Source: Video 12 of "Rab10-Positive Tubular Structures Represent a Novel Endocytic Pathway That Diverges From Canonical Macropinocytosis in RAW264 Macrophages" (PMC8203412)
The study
The authors film live RAW264 mouse macrophages expressing fluorescently tagged Rab10, a small GTPase of membrane traffic, during macropinocytosis (uptake of fluid through ruffles and cups of the cell surface). In most experiments they switch a light-activated Rac1 (PA-Rac1) on and off with blue light to induce ruffles and cups.

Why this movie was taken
It compares Rab10 with two recycling-endosome markers. It has two parts, apparently played one after the other: A, EGFP-Rab4 (fast recycling); B, EGFP-Rab11 (slow recycling). Each part has three panels: left, the EGFP marker (green); middle, mCherry-Rab10 (red); right, the merge, where overlap would look yellow. Different cells are shown in A and B. The cells were probably under repeated PA-Rac1 on-off cycling, but the caption does not say so. Playback is ×80 real time; no clock is printed and the frame interval is not stated. Scale bar 10 µm.

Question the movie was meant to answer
How does the distribution of Rab10 over time compare with that of Rab4 (A) and of Rab11 (B)?

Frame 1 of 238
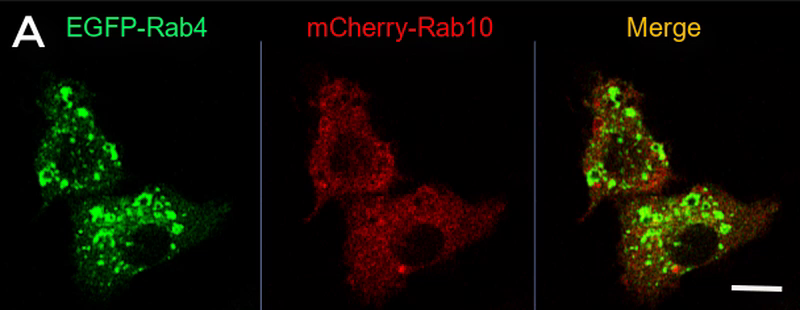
These two RAW264 macrophages drink fluid by macropinocytosis: Rac1-driven actin pushes up ruffles and cups, which close into macropinosomes, and Rab GTPases then help decide whether the membrane matures toward lysosomes or returns to the surface. A Rab in its GTP form sits on membrane; in its GDP form it is held soluble in the cytosol by GDI, so a tagged Rab reports where it has been recruited. Rab4 marks early endosomes and fast recycling in other cells (PMC10323252), and the experiment asks whether Rab10 joins that route or acts on separate membranes.

At this moment the two Rabs are in different states. Rab4 is largely membrane-bound, on many small puncta and on thick-walled rings a micron or more across, crowded around the nucleus of the lower cell and near the edges of the upper one. The rings enclose unlabelled lumens, so they are probably enlarged endosomes or earlier macropinosomes. Rab10 is mostly diffuse through the cytoplasm and depleted from the nuclei, with one bright perinuclear spot in the lower cell, possibly Golgi or recycling membrane. The Rab4 rings carry no obvious matching Rab10 coat. Rab10 is already somewhat recruited at one place, a small faint outline on the outer margin of the upper cell, possibly a fold or cup. One frame cannot say whether Rac1 is on.

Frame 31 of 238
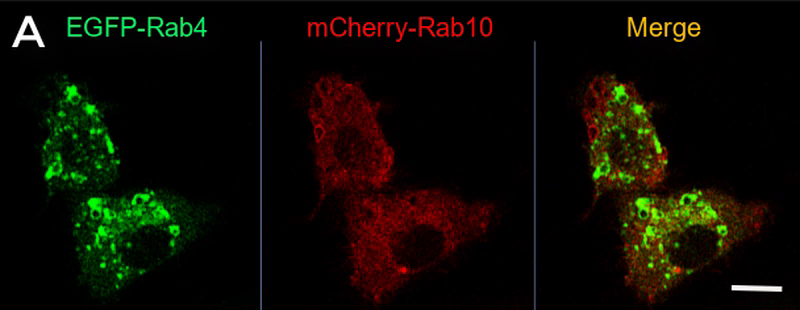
Rab10 is now gathering on a set of peripheral membranes that Rab4 does not mark. In the upper cell, the small Rab10 outline at the margin sharpens into a thin ring and fainter loops appear near the tip. Rab10 spots also appear late in the lower cell's tapering extension, where Rab4 is sparse. The outlines are probably ruffles, cups or newly formed macropinosomes, but a single optical section cannot tell an open cup from a sealed vesicle.

Rab4 stays on its thick-walled vacuoles and puncta, which shift and rearrange. One compact cluster in the lower cell resolves into a clear ring, through swelling, fusion or movement into focus. These vacuoles still carry no distinct Rab10 coat, and the Rab10 outlines carry little Rab4. The merged overlap around the lower nucleus looks like diffuse cytosolic signal rather than shared membrane.

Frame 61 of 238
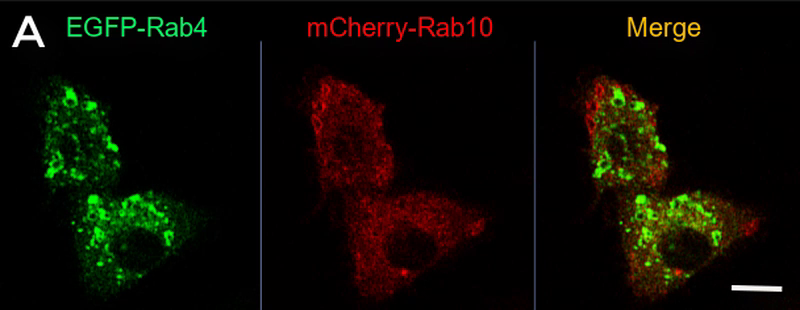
Rab10 is building up on membrane at two places on the cell periphery, again without Rab4. Along the outer margin of the upper cell, the earlier ring and faint loops become a chain of adjoining Rab10-lined loops, at their clearest partway through the interval. By the end the loops look narrower and more irregular. Cups or young macropinosomes that are shrinking, flattening or folding back into the surface would do this, as would drift out of the optical section; I see no loop clearly travel inward.

In the lower cell, the scattered Rab10 spots at the extension's tip give way to one compact patch that persists, probably folded ruffle membrane or clustered vesicles.

Rab4 stays on its thick-walled vacuoles, which shift only slightly and gain no clear Rab10 coat. The Rab10 loops likewise pick up no obvious Rab4 as they change, so nothing so far suggests a handover from Rab10 to Rab4. The lower cell's juxtanuclear Rab10 spot also persists without matching Rab4, consistent with a separate Rab10 store.

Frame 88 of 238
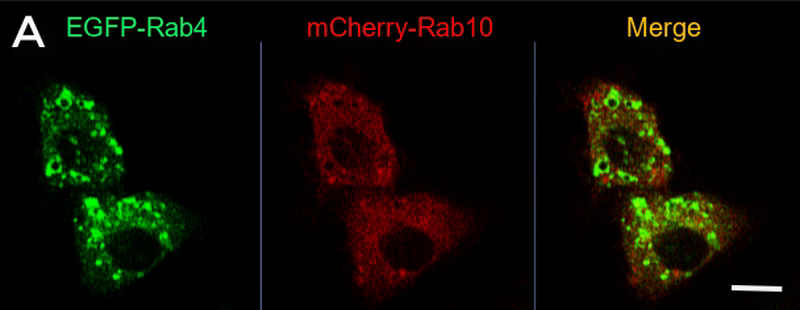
Rab10 is leaving the peripheral membranes it had gathered on, and Rab4 does not coat them as it goes. In the lower cell, the patch in the extension fades first, and the extension itself draws in by about 3 µm while the nucleus stays put; the patch may therefore have been folded membrane on a retracting edge. Along the upper cell's outer margin, the chain of loops thins to one narrow loop that lingers and then is lost, while a more compact Rab10 patch near the tip fades more slowly. Either Rab10 was released, probably by GTP hydrolysis and GDI extraction, or the membranes flattened back into the surface or left the section; I see no loop travel inward. Nearby Rab4 vacuoles stay visible, which argues against focus loss alone. A drop in Rac1 activity could explain it, but the light state is unknown.

A small Rab4 ring sharpens just inward of the fading Rab10 loops. Rab4 was already there early in the interval, beside the loops rather than on them, so this looks like a neighbouring endosome and not a conversion, though the two lie within a micron or two.

Rab10 remains diffuse, with modest patches near the upper cell's lower edge, and the lower cell's juxtanuclear spot dims late. Some Rab4-ringed vacuoles now show as dark holes in the Rab10 cytosol, confirming that their lumens exclude it.

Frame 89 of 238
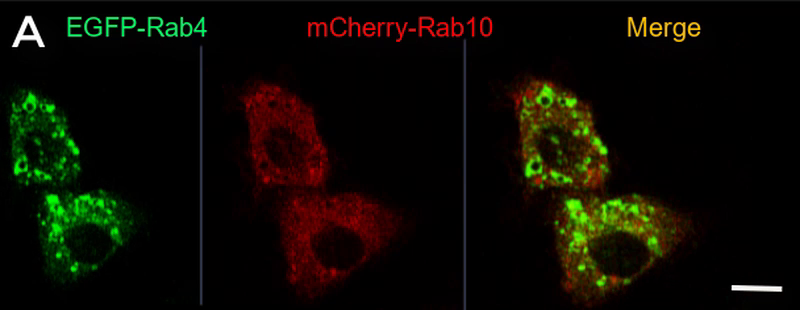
The two macrophages did not visibly change in this single-frame step. Both cells jump sideways together by different amounts in each panel, while their arrangement and spacing hold, so the picture itself is being shifted by an edited transition and the cells did not migrate. The same Rab4 vacuoles and puncta keep their arrangement around each nucleus, so little biological time can have passed and this is still the same pair of cells.

The Rab10 distribution therefore carries over: mostly diffuse, probably the soluble pool, with modest patches near the upper cell's lower edge. The small Rab10 patch there lies beside a Rab4-ringed vacuole without coating it, and the broader one also stays largely free of Rab4. That fits separate membranes lying close together, although persistence across one frame adds little to the evidence against a handover.

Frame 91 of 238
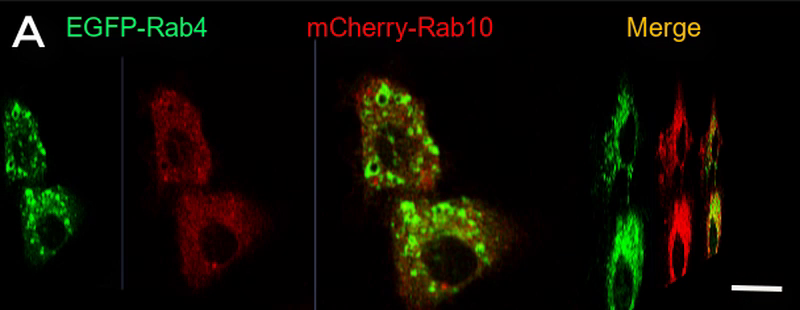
The Rab4 macrophages show no new biological event here: their ringed vacuoles, puncta and diffuse Rab10 keep the same arrangement as the movie turns to its second part, which also explains why the cells now look narrower.

The Rab4 sequence therefore ends with Rab10 back in a mostly diffuse, probably soluble, state. Over the sequence, Rab10 gathered on peripheral membranes and left them without Rab4 visibly joining, which argues against a simple handover to the Rab4 fast-recycling route, though brief or out-of-section contact could have been missed.

A different pair of cells is coming into view, presumably the Rab11 pair although the label still reads Rab4. Both markers are excluded from their nuclei, and the lower cell is brighter in both. The transition squeezes these cells sideways, so neither their slender shape nor the mixed signal in their merge can yet be read as biology or shared membrane.

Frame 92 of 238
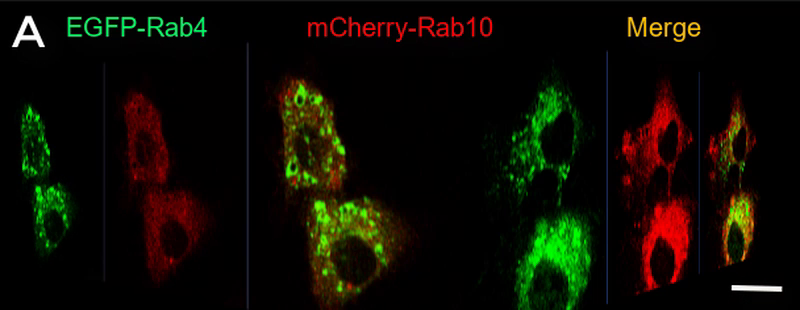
No biological change can be read in this one-frame step, because the movie is still turning from the Rab4 pair to the next pair. The outgoing macrophages keep the same Rab4 vacuoles and diffuse Rab10.

The incoming cells, presumably the Rab11 pair, are now spread widely enough to show their starting state. In the upper cell, the EGFP marker lies on many small puncta concentrated to one side of the nucleus, as expected for dispersed recycling endosomes, without the thick-walled vacuoles of the Rab4 cells. Rab10 fills the cytoplasm and also forms compact patches at that cell's margin, probably ruffles or young macropinosomes. A thin strand carrying both markers runs toward the lower cell beside a dark, rounded space, which could be a large vacuole or simply a gap between the cells. The lower cell's dense signal in both channels may be mostly high expression, so overlap there would not yet show shared membrane.

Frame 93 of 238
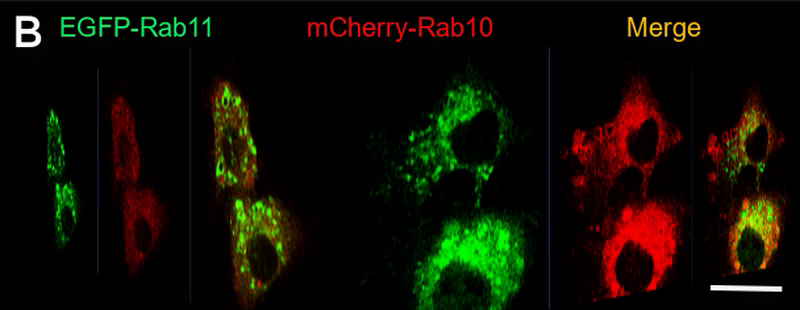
The cells themselves did not visibly change. The movie is still turning between pairs, but the label now confirms that the incoming macrophages express Rab11, the slow-recycling marker.

As these cells widen into view, the upper one shows Rab10 already on peripheral membrane. What I called compact patches at its margin are partly small rings and loops with dark centres, some side by side, plus a few denser clumps. They are probably cups, ruffle folds or young macropinosomes, so this cell appears to enter the sequence with Rab10 already recruited, whereas the Rab4 pair began with it mostly diffuse.

Rab11 sits mainly on puncta nearer the nucleus, thinning toward that margin, and forms no matching rings. In the merge the outermost Rab10 patches look largely free of Rab11, suggesting separate membranes, though the view is still squeezed. The lower cell's mixed signal remains uninterpretable because both markers are so dense there.

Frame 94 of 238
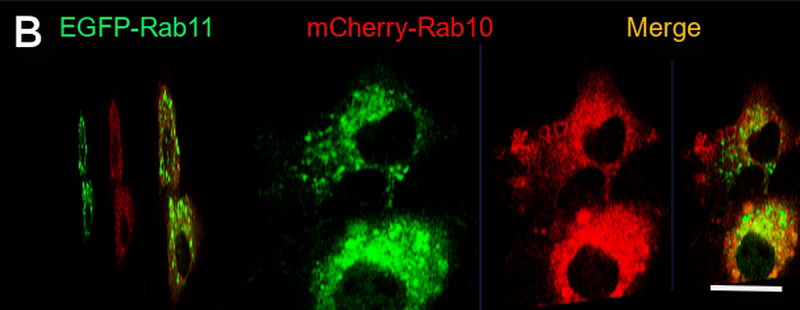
The macrophages show no biological change in this step; the movie is still turning, and the Rab11 pair keeps the same arrangement as it widens into view.

The wider view strengthens the reading that the upper cell starts with Rab10 already on peripheral membrane. Several Rab10 outlines along its margin now resolve as small rings with dark centres, next to denser clumps, as expected for cups, ruffle folds or young macropinosomes. Rab11 remains on puncta massed beside the nucleus and scattered outward, with only faint spots near the margin and no matching rings.

Rab11 puncta also line the thin strand toward the lower cell, so the strand is probably a slender cytoplasmic process containing recycling vesicles. Dark space lies on both sides of it, which makes a gap between the cells somewhat more likely than a giant vacuole. The lower cell's crowded signals still cannot show whether the two Rabs share membrane.

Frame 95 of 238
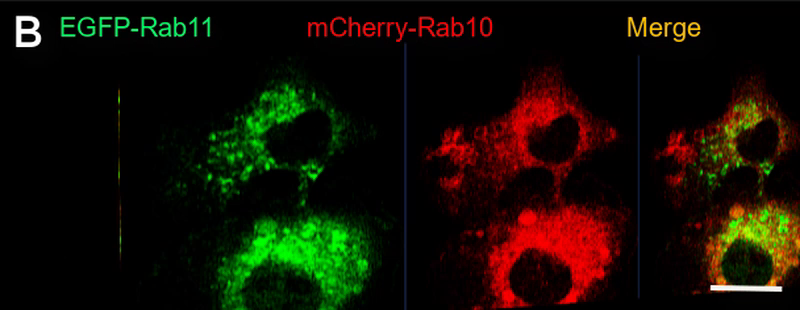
The upper macrophage shows no convincing change in this step. The two small Rab10 rings between the cell body and the outer clump look less crisp, but the turning picture is still stretching the cells, which softens thin outlines, so this cannot be read as Rab10 leaving those membranes. The clump beside them stays bright, and with the wider view it looks branched, as a set of ruffle folds or adjoining cups would.

Rab11 stays on puncta beside the nucleus and at the base of the strand, and does not gather near the rings or the clump. In the lower cell, a compact round body at the upper edge seems to carry both markers. It is the best candidate so far for shared membrane, although heavy expression could produce the same overlap.

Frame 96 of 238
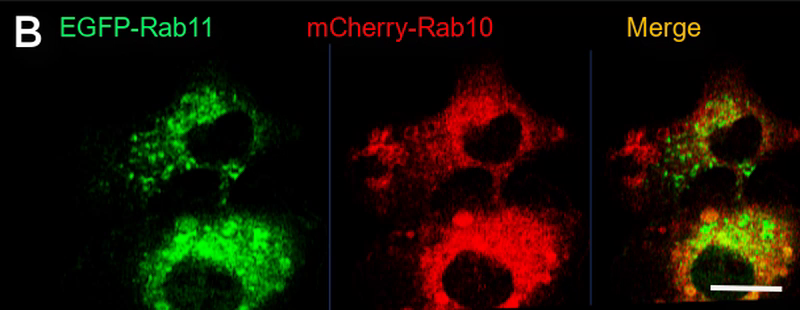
The macrophages show no convincing change in this step, as the Rab11 pair is still widening into view. The upper cell keeps its branched Rab10 clump at the margin, and small Rab10 outlines are still visible between clump and cell body, so those membranes have kept their Rab10. Rab10 also marks a small patch at the opposite tip of this cell, where Rab11 is sparse, so Rab10 seems to be recruited at more than one edge without it.

In the lower cell, the round body at the upper edge persists with both markers, and similar bodies along its sides also show mixed signal, with Rab10 stronger. They look filled rather than ringed, so they could be shared endosomes, clustered vesicles or cytoplasm-filled bulges carrying both overexpressed proteins. Overlap alone does not establish a common membrane.

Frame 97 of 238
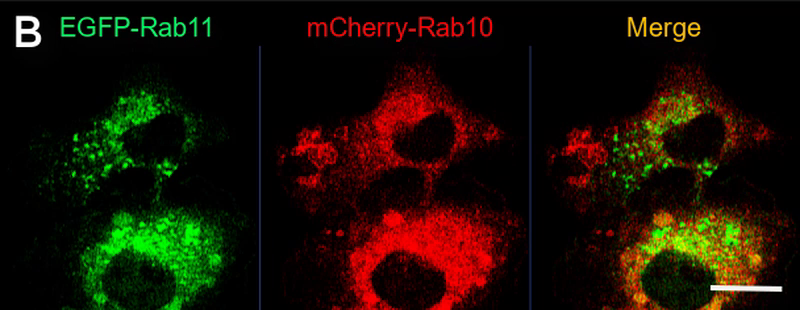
The cells show no convincing biological change, but the turn between pairs now looks complete, so the Rab11 macrophages can be read at their true proportions. The upper cell's branched Rab10 clump resolves into adjoining thin-walled loops around dark interiors. That suits a cluster of cups, ruffle folds or young macropinosomes better than a solid aggregate, though one section cannot show which are sealed. Rab11 remains on separate puncta between this cluster and the nucleus and does not outline the loops, which supports Rab10 being on peripheral membrane without Rab11 at the outset.

A faint Rab10 line now borders the dark space on the side of the strand away from the cluster. It is probably a thin cell edge or the wall of a very large vacuole, so my preference for a simple gap is weakened. The lower cell's round bodies still carry both markers and look filled, leaving shared membrane unproven there.

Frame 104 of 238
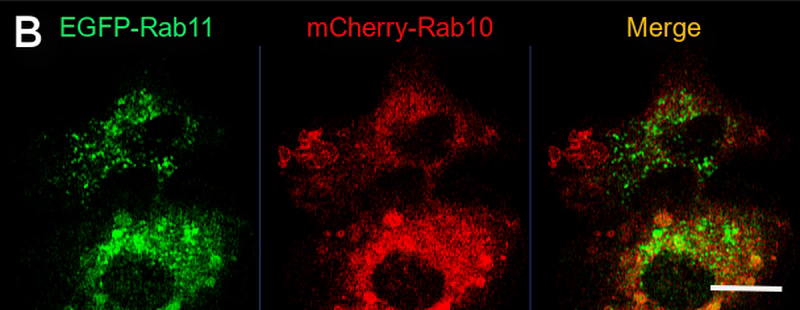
The upper macrophage is remodelling its Rab10-lined peripheral membranes, now with no turning picture to confuse the reading. Within the marginal cluster, adjoining loops rearrange into a broader rounded outline with spots inside, while a small loop becomes distinct at the outermost edge. The patches on the cluster's side nearer the lower cell fade, as does the small ring toward the cell body. Folding ruffles, merging cups or young macropinosomes reshaping could all do this, and one section cannot separate them; I see no loop travel inward.

Rab11 puncta shuffle between cluster and nucleus but do not outline the loops or gather where Rab10 fades, so no handover appears.

Diffuse signal drops in both cells and both channels, so bleaching or focus drift is likelier than Rab10 leaving the cytosol for membrane. The loops nevertheless remain distinct. In the lower cell, the filled upper-edge body keeps both markers, so shared membrane there remains unproven.

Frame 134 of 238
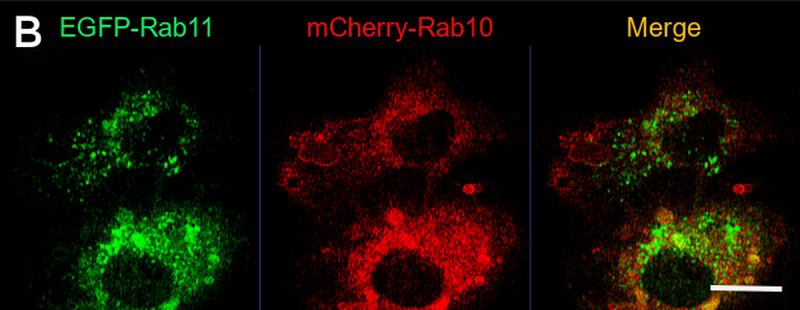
The upper macrophage is reshaping its Rab10-lined margin: the crowded loops of the cluster give way to one larger, thin-walled rounded compartment, about 6 by 4 µm, which is still outlined at the end. Ruffle folds opening into a broad cup, or macropinosomes fusing, could produce this. A separate, smaller Rab10 ring takes shape beside it at the outermost edge late in the interval, small rings come and go nearby, and the Rab10 patch at the opposite tip disperses.

Rab11 now faintly follows part of that large compartment. A thin Rab11 arc lies on the side of its wall facing the puncta field and coincides with the Rab10 outline, which fits partial Rab11 recruitment or recycling vesicles pressed against the wall. It is weak beside the Rab10 signal, and the surrounding loops lack it.

Meanwhile a ring under two microns wide appears faintly in the dark space beyond the strand, then brightens in place and gains a neighbouring spot. Its growing signal fits local Rab10 recruitment, though rising into focus is possible. It carries no clear Rab11 even though its Rab10 is brighter than that of the large compartment, so leakage of Rab10 signal between channels does not explain the Rab11 arc. The diffuse signal partly rebounded, so bleaching alone does not explain its earlier drop.

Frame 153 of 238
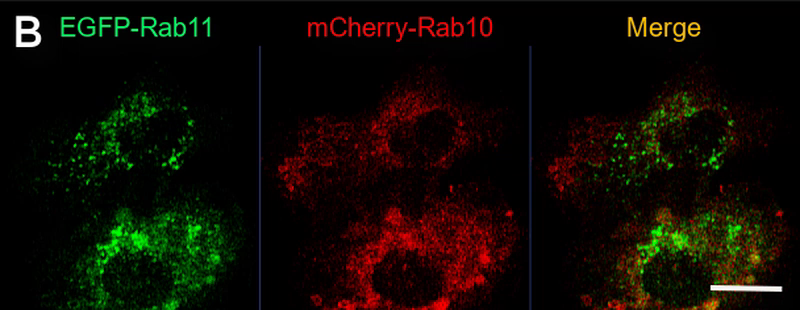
Rab10 membranes turn over at the edges of both macrophages, and Rab11 joins only one of them faintly. The upper cell's large rounded compartment persists through most of the interval as its Rab10 outline weakens, while a thin, broken Rab11 outline, clearest past mid-interval, traces the same wall. Rab11 may therefore reach this membrane, weakly, as Rab10 declines. The smaller outer-edge ring beside it grows into a bright, branched rosette of Rab10 without Rab11 and then softens to a lumpy patch.

From the top of the large compartment, Rab10 also extends inward along the cell's margin as a thin line about 4 µm long, lasting roughly half the interval. It could be a membrane tubule or the edge of a fold; in this study's film of EGFP-Rab10 alone, tubules grow from similar compartments.

Beyond the strand, the spot beside the small ring becomes a second ring, the pair reduces to one smaller ring, and that too vanishes, leaving only specks. Brief Rab10 recruitment followed by release would explain this, as would collapse or loss from the section; Rab11 never clearly coats these rings. The lower cell gains a Rab10 spot at its far edge and small loops at its lower side, possibly new ruffle or cup sites.

Diffuse Rab10 dims in both cells while Rab11 puncta stay bright, so bleaching or focus drift may exaggerate the loss.

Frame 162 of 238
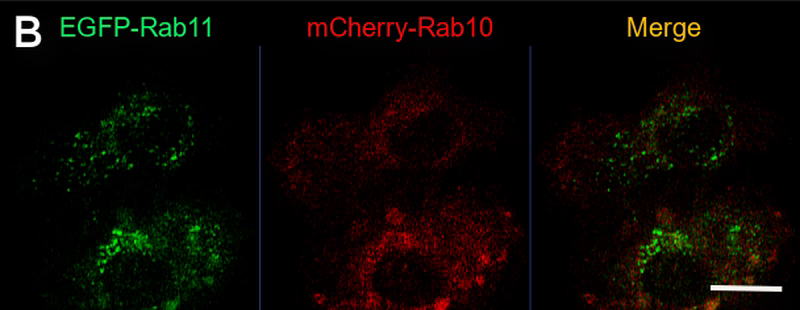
Rab10 is probably coming off the upper macrophage's marginal membranes. The lumpy cluster at its outer edge keeps some branched outline through the first half of the interval, then softens into weak, grainy signal before and during the sharpest dimming. GTP hydrolysis and extraction by GDI could do this, as could ruffles flattening or moving out of the section. No loop is seen moving inward, and Rab11 puncta do not gather at the margin as Rab10 fades. The last Rab10 speck beyond the strand is lost early, completing the turnover there.

The sharpest dimming, over the last few frames, takes about a third of both Rab10 and Rab11 signal from the two cells together, too broadly to be specific Rab10 release; focus drift or changed illumination is likelier. The lower cell's far-edge Rab10 spot stays visible, and its lower-side patch persists, so recruitment has not ended everywhere. Its filled upper-edge body also remains, with Rab10 stronger than a diffuse Rab11 signal, which fits cytoplasm-filled protrusion as well as shared endosomal membrane.

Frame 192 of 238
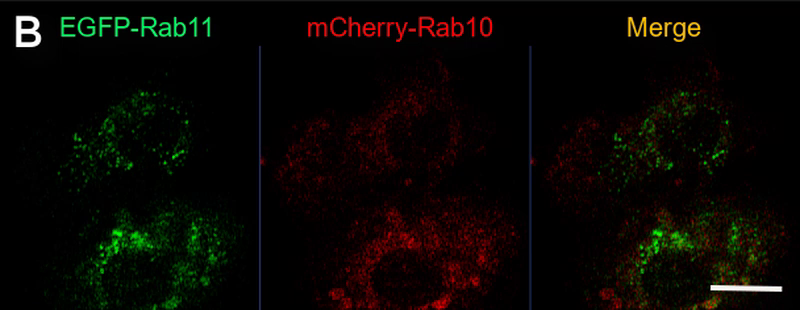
Rab10 returns to membrane at the edges of both macrophages, in a second, weaker round. After the upper cell's margin fades to grain, small Rab10 loops and clumps re-form there from mid-interval, and a ringlike patch appears at another tip; Rab11 does not visibly join them. This suggests renewed ruffling or cup formation, possibly another Rac1 pulse, though the light state is unknown. Both sites weaken again by the end.

In the lower cell, Rab10 outlines adjoining rings at the lower edge, which later blur into a compact body. Rab11 behaves differently on neighbouring rings here: the outermost one takes on a speckled Rab11 outline around mid-interval and then is lost, while the ring beside it stays nearly free of Rab11. Limited, short-lived Rab11 recruitment to some Rab10 membranes would explain this, as would small Rab11 vesicles touching the rim.

Both markers brighten and then dim across both cells, so focus or illumination exaggerates these swings; the newly resolved loops are better evidence of recruitment than intensity. Elsewhere Rab11 stays on inner puncta, some aligning into a short streak beside the upper nucleus. The lower cell's far-edge Rab10 spot outlasts the earlier drop, vanishing only near mid-interval.

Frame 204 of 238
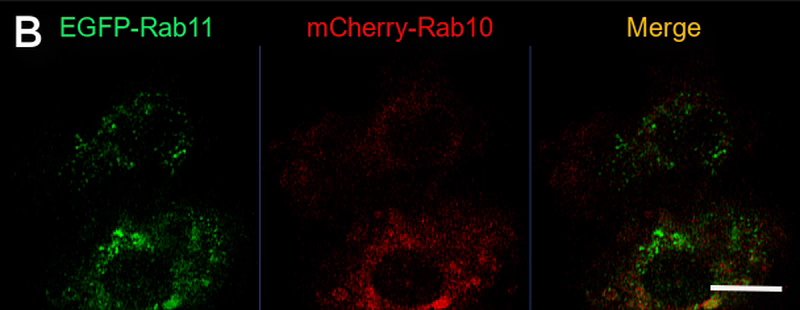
Rab10 keeps turning over on small membranes, and at the end Rab11 appears on one of them. In the lower cell, the compact Rab10 body at the lower edge resolves again into a dark-centred ring about 2 µm across. It carries almost no Rab11 through most of the interval, but a Rab11 outline shows on it in the last image. The lower cell's overall Rab11 rises only slightly at that moment, so local recruitment to a membrane that already held Rab10 is likely, although a small shift of the optical section could bring a Rab11-coated part of the vesicle into view.

Elsewhere Rab11 does not join. A tiny Rab10 ring in the dark space between the cells tightens into a spot, shrinks in place and is gone near the end, and a Rab10 spot far out beyond the upper cell's margin vanishes earlier. Both could be small vesicles or cups shedding Rab10, collapsing or leaving the section; neither moves inward.

Both markers dim around mid-interval and then partly recover, again suggesting focus or illumination. The upper cell's Rab10 stays weak even so, and only a faint, patchy outline remains at its margin. The brightest underside body of the lower cell keeps both markers, leaving shared membrane possible there. The Rab11 streak beside the upper nucleus loosens into separate spots.

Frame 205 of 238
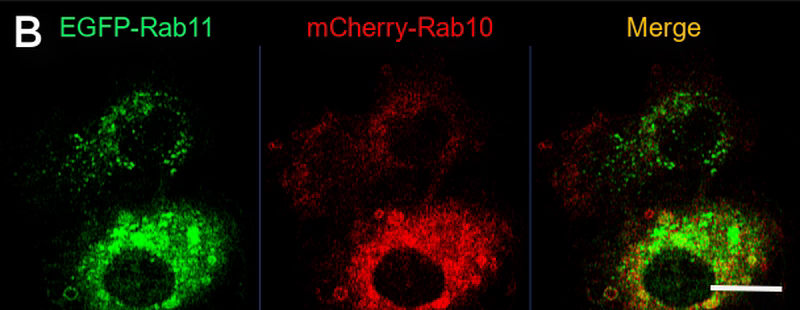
The two macrophages probably did not recruit this much Rab in one step: Rab10 and Rab11 brighten together in both cells, the nuclear outlines sharpen and the connecting strand reappears, so focus or illumination recovery is likelier.

The better view does show Rab10 on several small rings. One lies beyond the upper cell's margin and another on the lower cell's upper edge, both without clear Rab11. They could be cups or young macropinosomes, but may have been present and unseen before.

In the lower cell, the ring at the side near the nucleus now carries a bright, continuous Rab11 outline matching its Rab10 rim. The rim stands out against the cytosol on both of its sides, so this is Rab11 on membrane and not merely heavily expressed protein around a vesicle. Rab11 became visible there only just before this frame, on a ring that had held Rab10 longer, so the order fits Rab11 joining a Rab10 membrane. Because the optical section probably moved at the same time, the timing of its arrival is less secure than its presence. A smaller body on the opposite side also shows both markers.

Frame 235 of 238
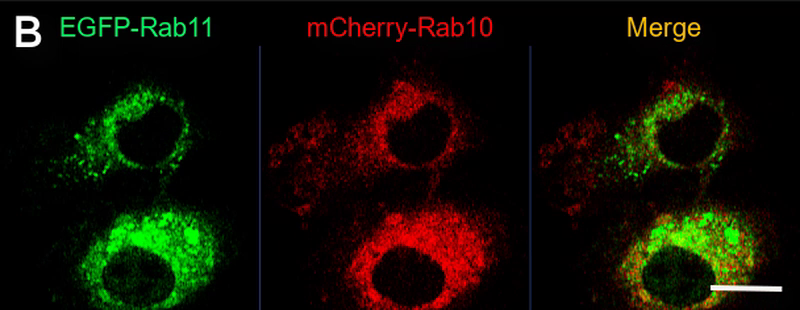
Rab10 goes through a third round of recruitment and loss at the upper macrophage's margin, this time with an unusually clear sequence. Small Rab10 rings and clumps become crisp, adjoining loops, then an oval, smooth-walled compartment roughly 3 by 5 µm. It keeps its outline for a while, then quickly breaks into grain and is lost. Its growth fits ruffle folds closing into a large cup or macropinosome, or smaller ones fusing. Because cytosolic Rab10 stays steady as the outline fades, local Rab10 release is likelier than dimming, although collapse or leaving the section remains possible. It does not travel inward.

Rab11 partly joins this compartment. As the oval sharpens, a thin Rab11 line and spots appear along its wall, on the side facing the puncta, and among the smaller loops packed against it, strongest around mid-interval. This signal stays weak and fades along with the Rab10 outline, so Rab11 does not replace Rab10. A bright Rab10 ring at the outermost edge stays nearly free of Rab11, so the association is selective. Small Rab10 loops remain at the outer margin.

In the lower cell, the Rab10 ring at the upper edge brightens, then vanishes. The ring carrying both markers beside the nucleus loses much of its Rab11 first, while its Rab10 rim holds, and then disappears abruptly. Rab11 was thus a passing visitor there, not a marker that outlasted Rab10.

